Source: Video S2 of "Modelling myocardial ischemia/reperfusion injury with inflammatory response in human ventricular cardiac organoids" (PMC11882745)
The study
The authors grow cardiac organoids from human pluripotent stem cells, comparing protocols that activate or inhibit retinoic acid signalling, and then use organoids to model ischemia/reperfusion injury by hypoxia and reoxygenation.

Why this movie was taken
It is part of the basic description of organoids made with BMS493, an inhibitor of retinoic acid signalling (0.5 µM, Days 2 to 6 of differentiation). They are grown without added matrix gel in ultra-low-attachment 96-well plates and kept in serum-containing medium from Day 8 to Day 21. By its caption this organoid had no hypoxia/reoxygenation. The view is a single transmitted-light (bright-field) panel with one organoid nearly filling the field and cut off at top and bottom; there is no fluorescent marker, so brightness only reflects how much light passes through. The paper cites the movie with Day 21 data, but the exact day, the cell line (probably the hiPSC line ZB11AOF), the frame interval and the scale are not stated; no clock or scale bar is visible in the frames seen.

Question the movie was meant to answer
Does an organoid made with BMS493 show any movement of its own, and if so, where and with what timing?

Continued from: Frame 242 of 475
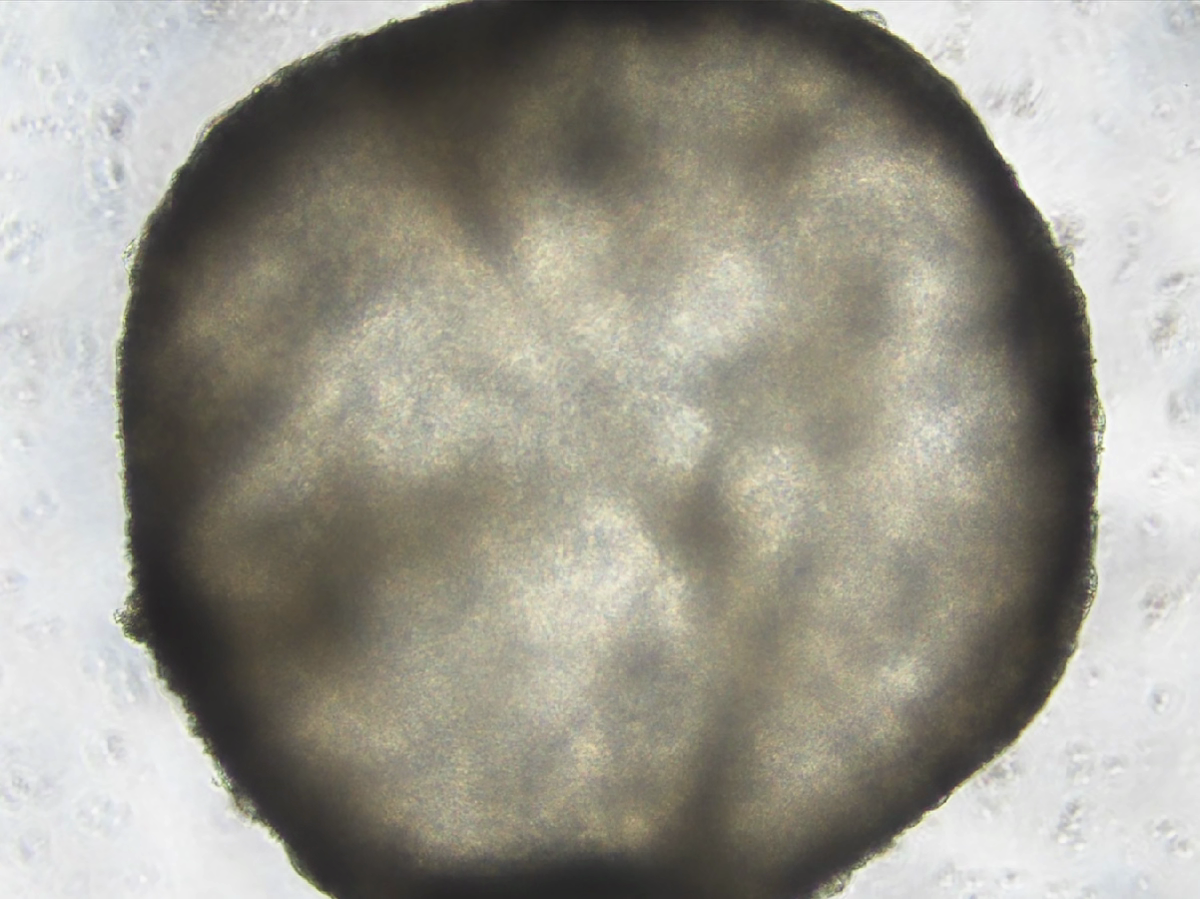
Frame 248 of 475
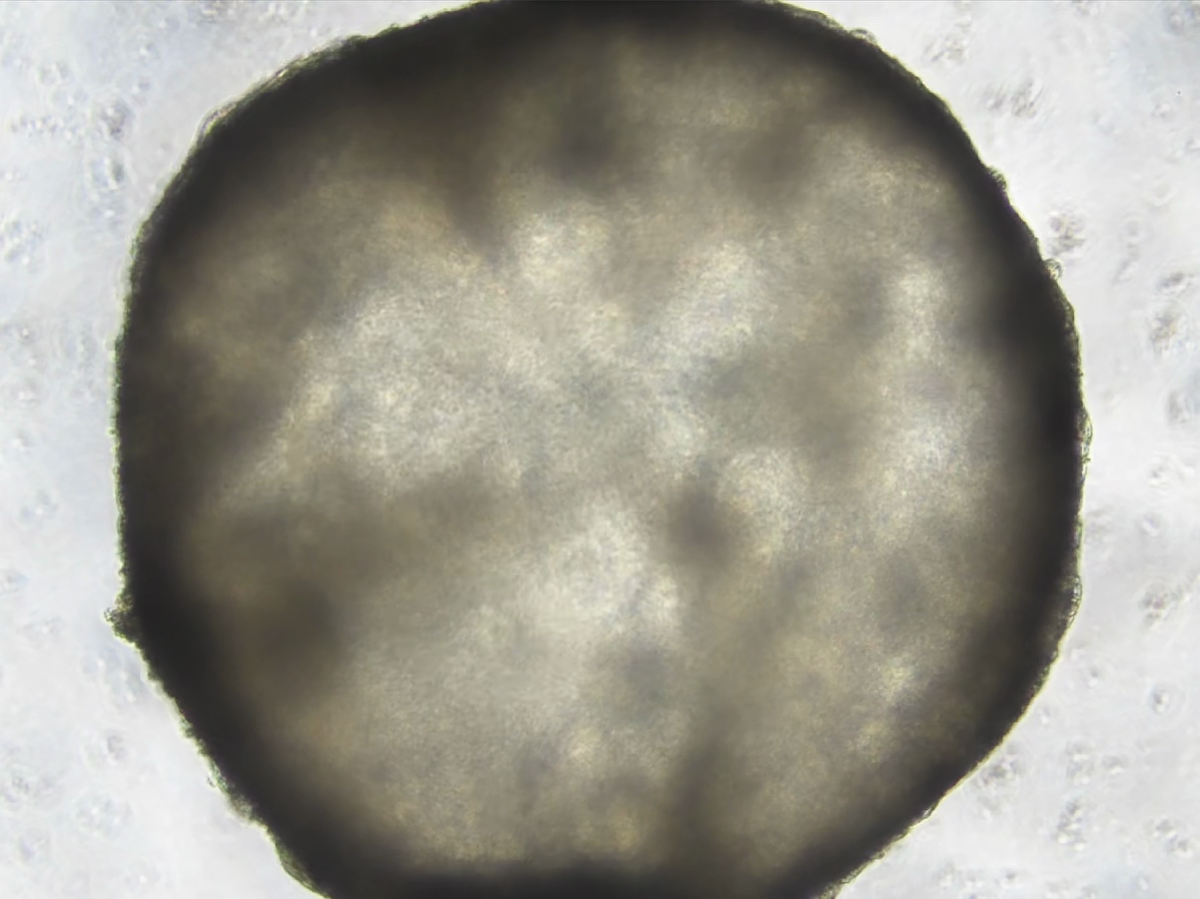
The organoid starts a third contraction about 88 frames after the second, close to the first interval of about 90, so its beating now looks nearly regular, perhaps very slightly faster. The interior begins to change at frame 243, and the outline swells by about a quarter of a percent of the organoid's width to frame 245. The usual flank then pulls in from about frame 246, by roughly 1.7 percent at frame 248. The opposite flank and its clump move outward by a third to a half as much, while the outside specks stay put. The body again narrows and slides.

Small cell clumps also come into profile along the contracting flank, suggesting that its surface rolls or tilts as well as shortening. Probably one dominant group of pacing cardiomyocytes reaches threshold at a steady rate and recruits the same coupled muscle. The interior led the wall's inward pull by about three frames in the first two beats too. That head start could reflect early-shortening muscle or simply tilt, so it does not locate the pacemaker.

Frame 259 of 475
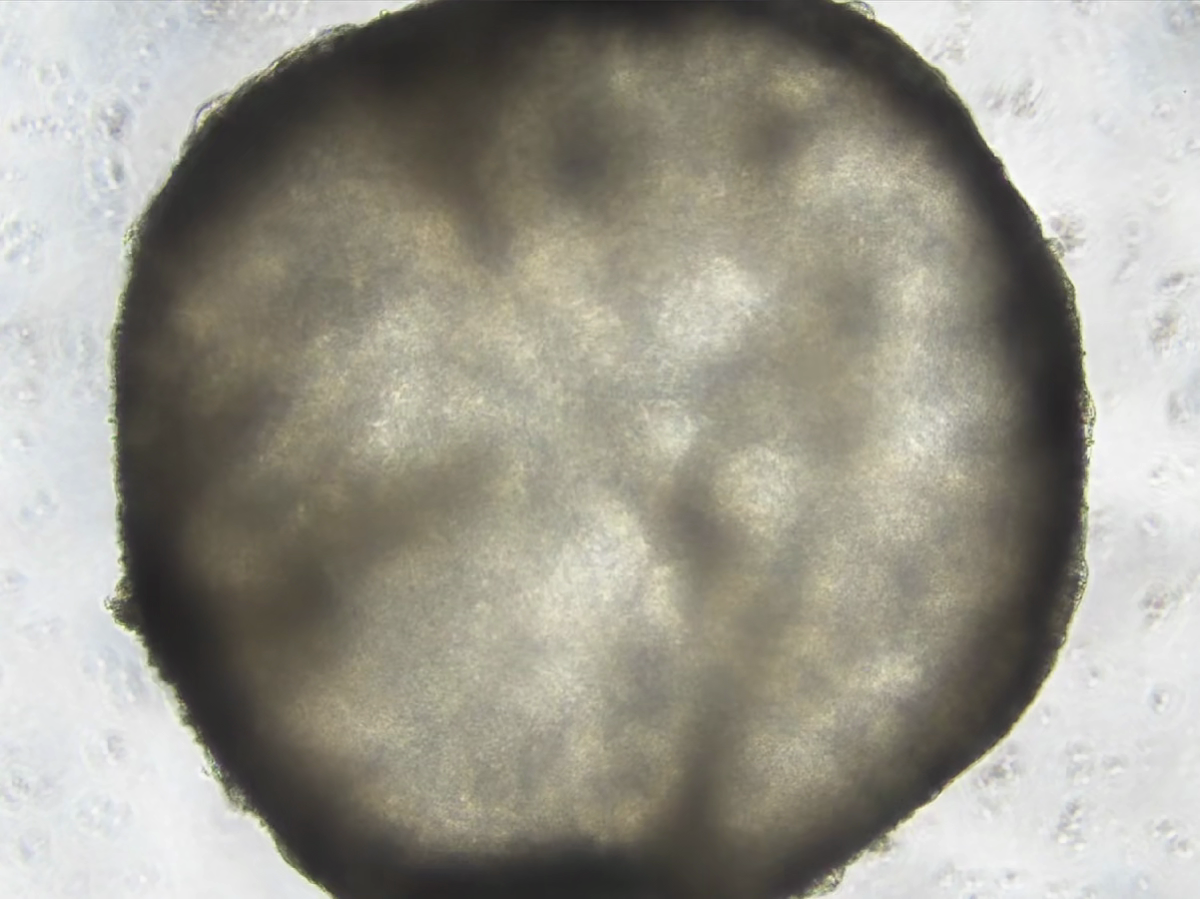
The organoid reaches the peak of its third contraction and is well into relaxing, so a complete beat is again taking shape. The usual flank is innermost at about frames 250 to 252, eight or nine frames after onset, as in the earlier beats. It passes its frame 248 position by about frame 255 and is roughly halfway back to rest by frame 258. The similar delay suggests that cardiomyocytes switch force on and off on much the same schedule each time, probably set by their calcium release and removal.

The opposite flank goes slightly farther out and starts back, while its attached clump moves along the wall by nearly two percent of the organoid's width, and both cut-off ends shift too. The body is therefore also sliding or rocking along that axis, not only widening. Small clumps on the contracting flank become less prominent, consistent with the tissue tilting back. Full recovery has not yet occurred.

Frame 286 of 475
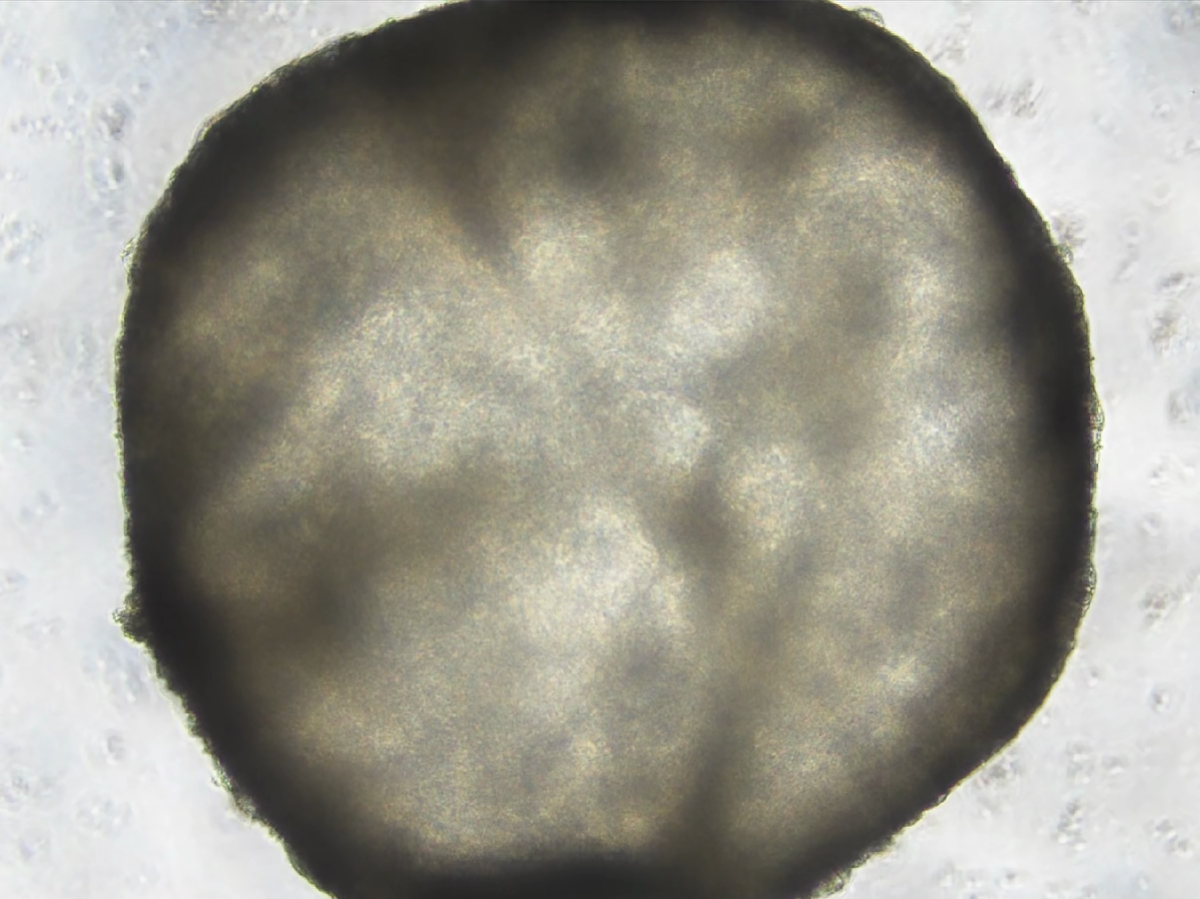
The organoid goes through the slow tail of its third relaxation, nearing the end of recovery on a schedule close to the first two beats. The flank that pulled inward keeps creeping outward, by a little under one percent of the organoid's width, with about two thirds of that by frame 268 and progressively less through frame 286. The opposite flank edges inward by somewhat less, and its attached clump also moves back along the wall by one to two percent, while the outside specks stay put. The unanchored body is therefore mainly sliding and turning back, with only slight widening.

Inside, the dark mass near the clump-bearing flank also drifts back by nearly two percent, most of it by frame 268, so deeper tissue is probably untwisting or tilting too. This decelerating return fits viscoelastic recoil after the cardiomyocytes have largely released force. No new contraction appears; at the established interval, the next would begin near frames 331 to 333.

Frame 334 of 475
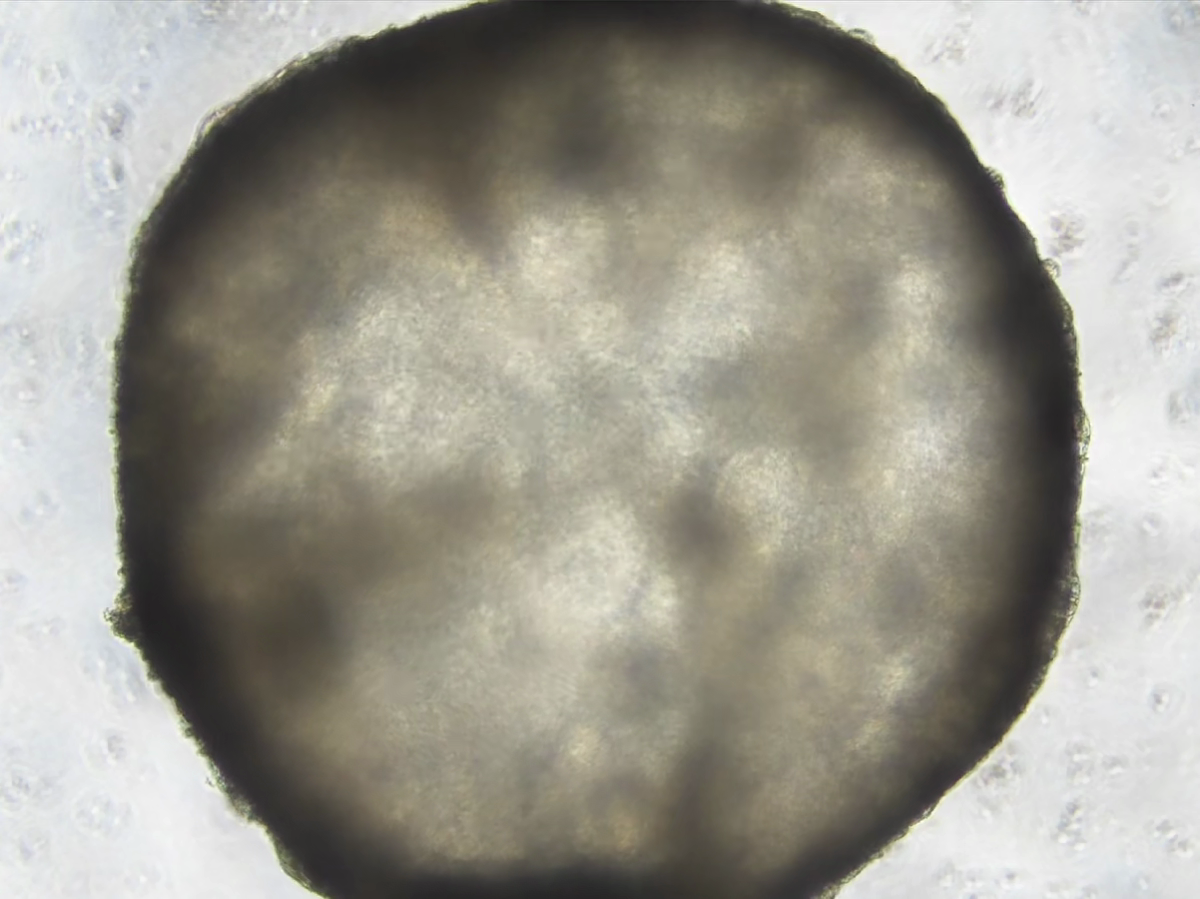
The organoid rests and then fires a fourth time, so its beating now looks close to regular over three intervals. Wall and interior hold nearly still from about frame 294 to 327, as in the earlier pauses. The interior begins to shift at frames 328 to 329, and by frame 334 the usual flank has pulled in by about 1.8 percent of the organoid's width. The opposite flank and its clump move outward by roughly a quarter to a half as much, and the outside specks stay put.

The beat starts a little before the predicted 331 to 333. Intervals of about 90, 88 and 86 frames each differ by about two frames, more than the one-frame uncertainty of the onsets, so the organoid is probably quickening slightly, by some five percent in all.

Small clumps again come into profile on the contracting flank and inner patches shift, so the same coupled muscle is probably recruited. A stable pacing group, resetting after each firing, would explain the near-regular timing and the repeated pattern, with small changes in its rate of depolarisation explaining the quickening.

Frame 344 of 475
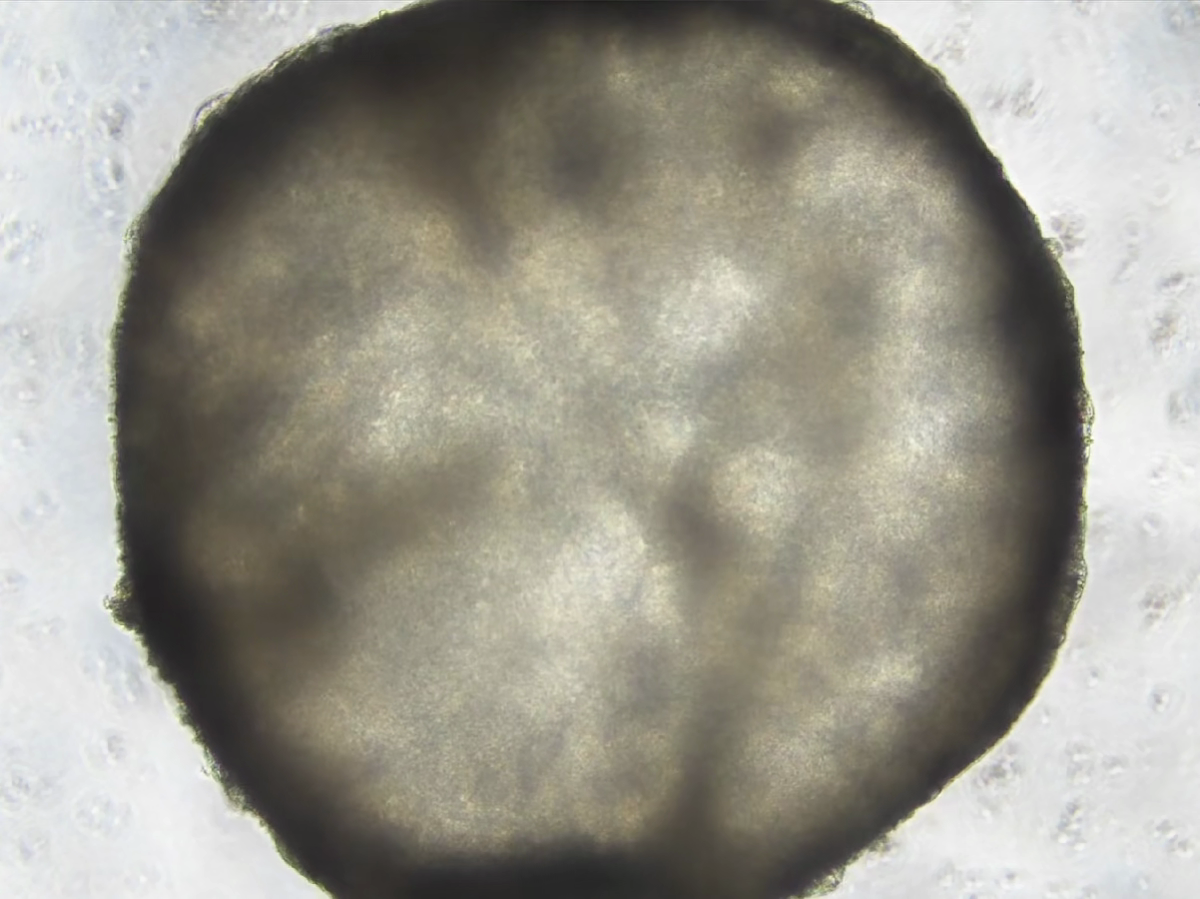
The organoid passes the peak of its fourth contraction and starts to relax. The usual flank pulls in about half a percent of the organoid's width farther and is innermost near frame 337, about eight frames after onset. It passes its frame 334 position by about frames 339 to 341 and is roughly halfway back by frame 344. Peaks are about 91, 87 and 86 frames apart, the same slight quickening as the onsets show.

The opposite flank goes a little farther outward, and its attached clump shifts along the wall by one to two percent, as do the cut-off ends, while the outside specks stay put. The body again slides or rocks as the muscle lets go. The dark mass inside, near that flank, shifts back from its farthest position by more than one percent, so deeper tissue moves too.

Probably calcium removal ends force in coupled cardiomyocytes on a repeatable schedule, and the stretched tissue then recoils. Slow recovery is still to come.

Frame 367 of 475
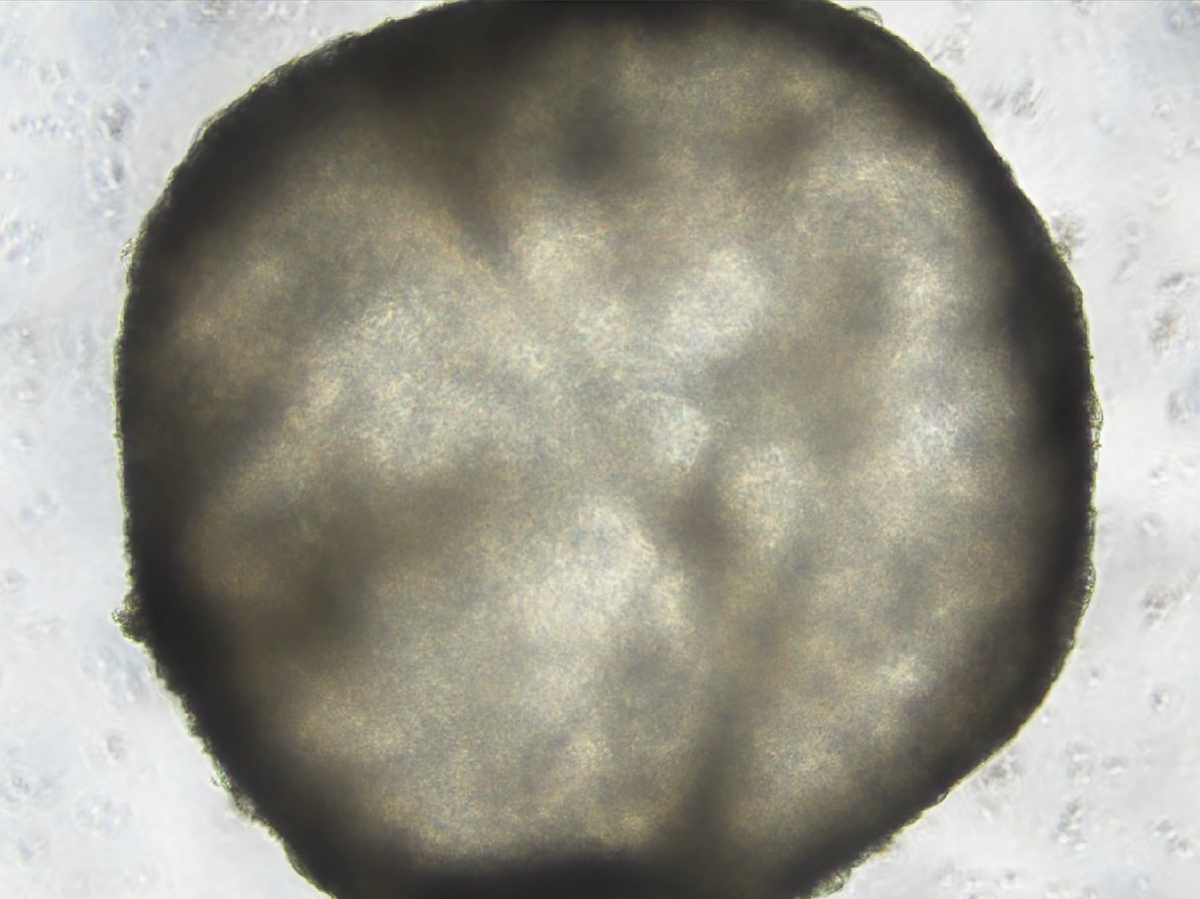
The organoid goes through the slow tail of its fourth relaxation, closely repeating the third. The flank that pulled inward creeps out by just under one percent of the organoid's width, about two thirds of it by frame 352, some 15 frames after the peak, and only slightly more after about frame 359. The opposite flank edges inward by somewhat less, and its clump moves back along the wall by more than one percent, while the outside specks stay put. The body is therefore sliding and turning back while widening slightly. Inside, the dark mass near the clump-bearing flank drifts back by nearly two percent, as in the third tail.

This matched, decelerating path suggests stable tissue stiffness and drag, with the cardiomyocytes probably largely relaxed and the stretched wall recoiling passively. No fatigue is evident. The next beat, expected near frames 415 to 419, will test the slight quickening.

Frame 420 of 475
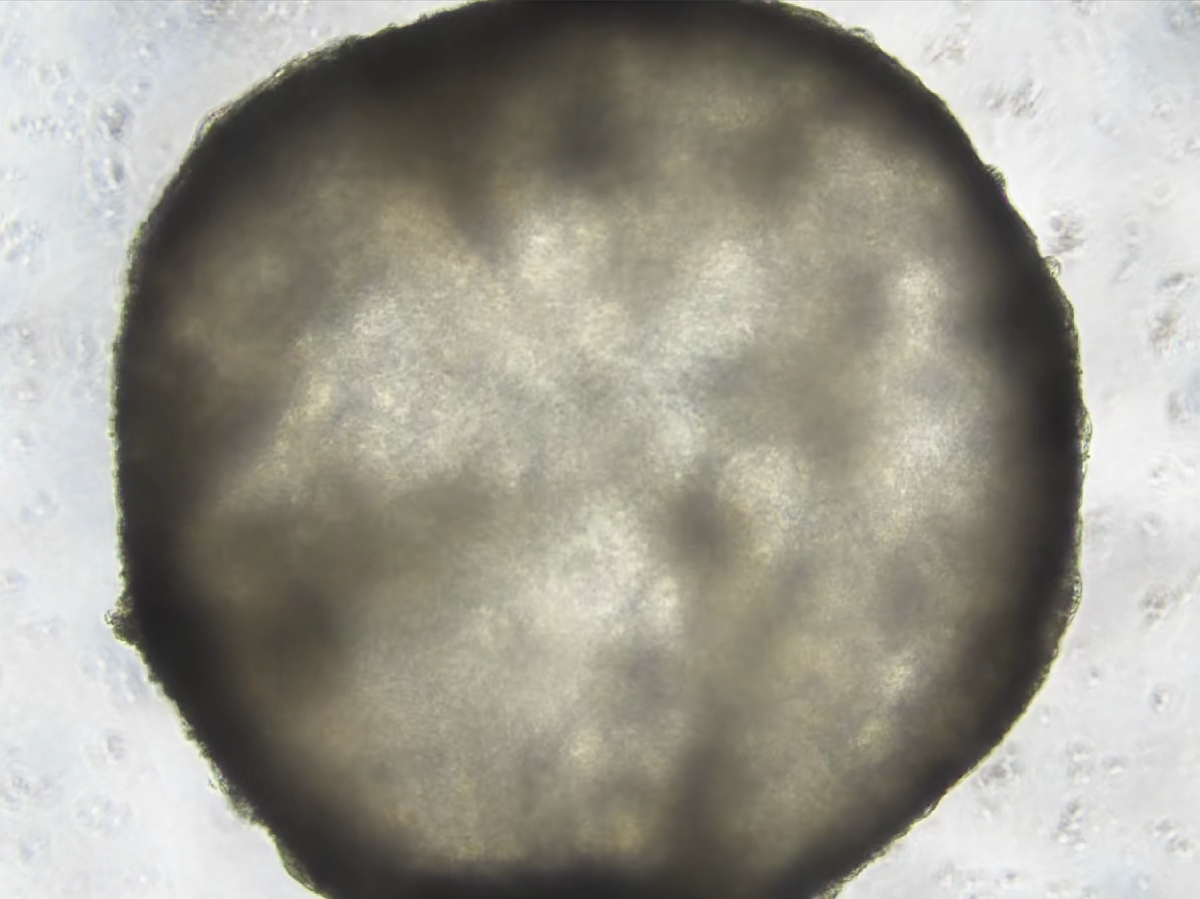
The organoid rests, then fires a fifth time on schedule, so steady spontaneous pacing now has support from four intervals. The wall and interior hold nearly still from frame 376 through 414, and the interior begins to shift at frame 415. By frame 420 the usual flank has pulled in by about one and a half percent of the organoid's width, while the opposite flank and its clump move outward by a quarter to a half as much and the outside specks stay put.

Small clumps again stand in profile on the contracting flank, as in the early phase of beats three and four. The interval is about 86 to 87 frames, like the one before it. The quickening from 90 to 86 frames has therefore stopped or slowed.

Pacing cardiomyocytes probably drift to threshold at an almost constant rate, marginally faster than at first, perhaps after warming or handling, and recruit the same coupled muscle each time.

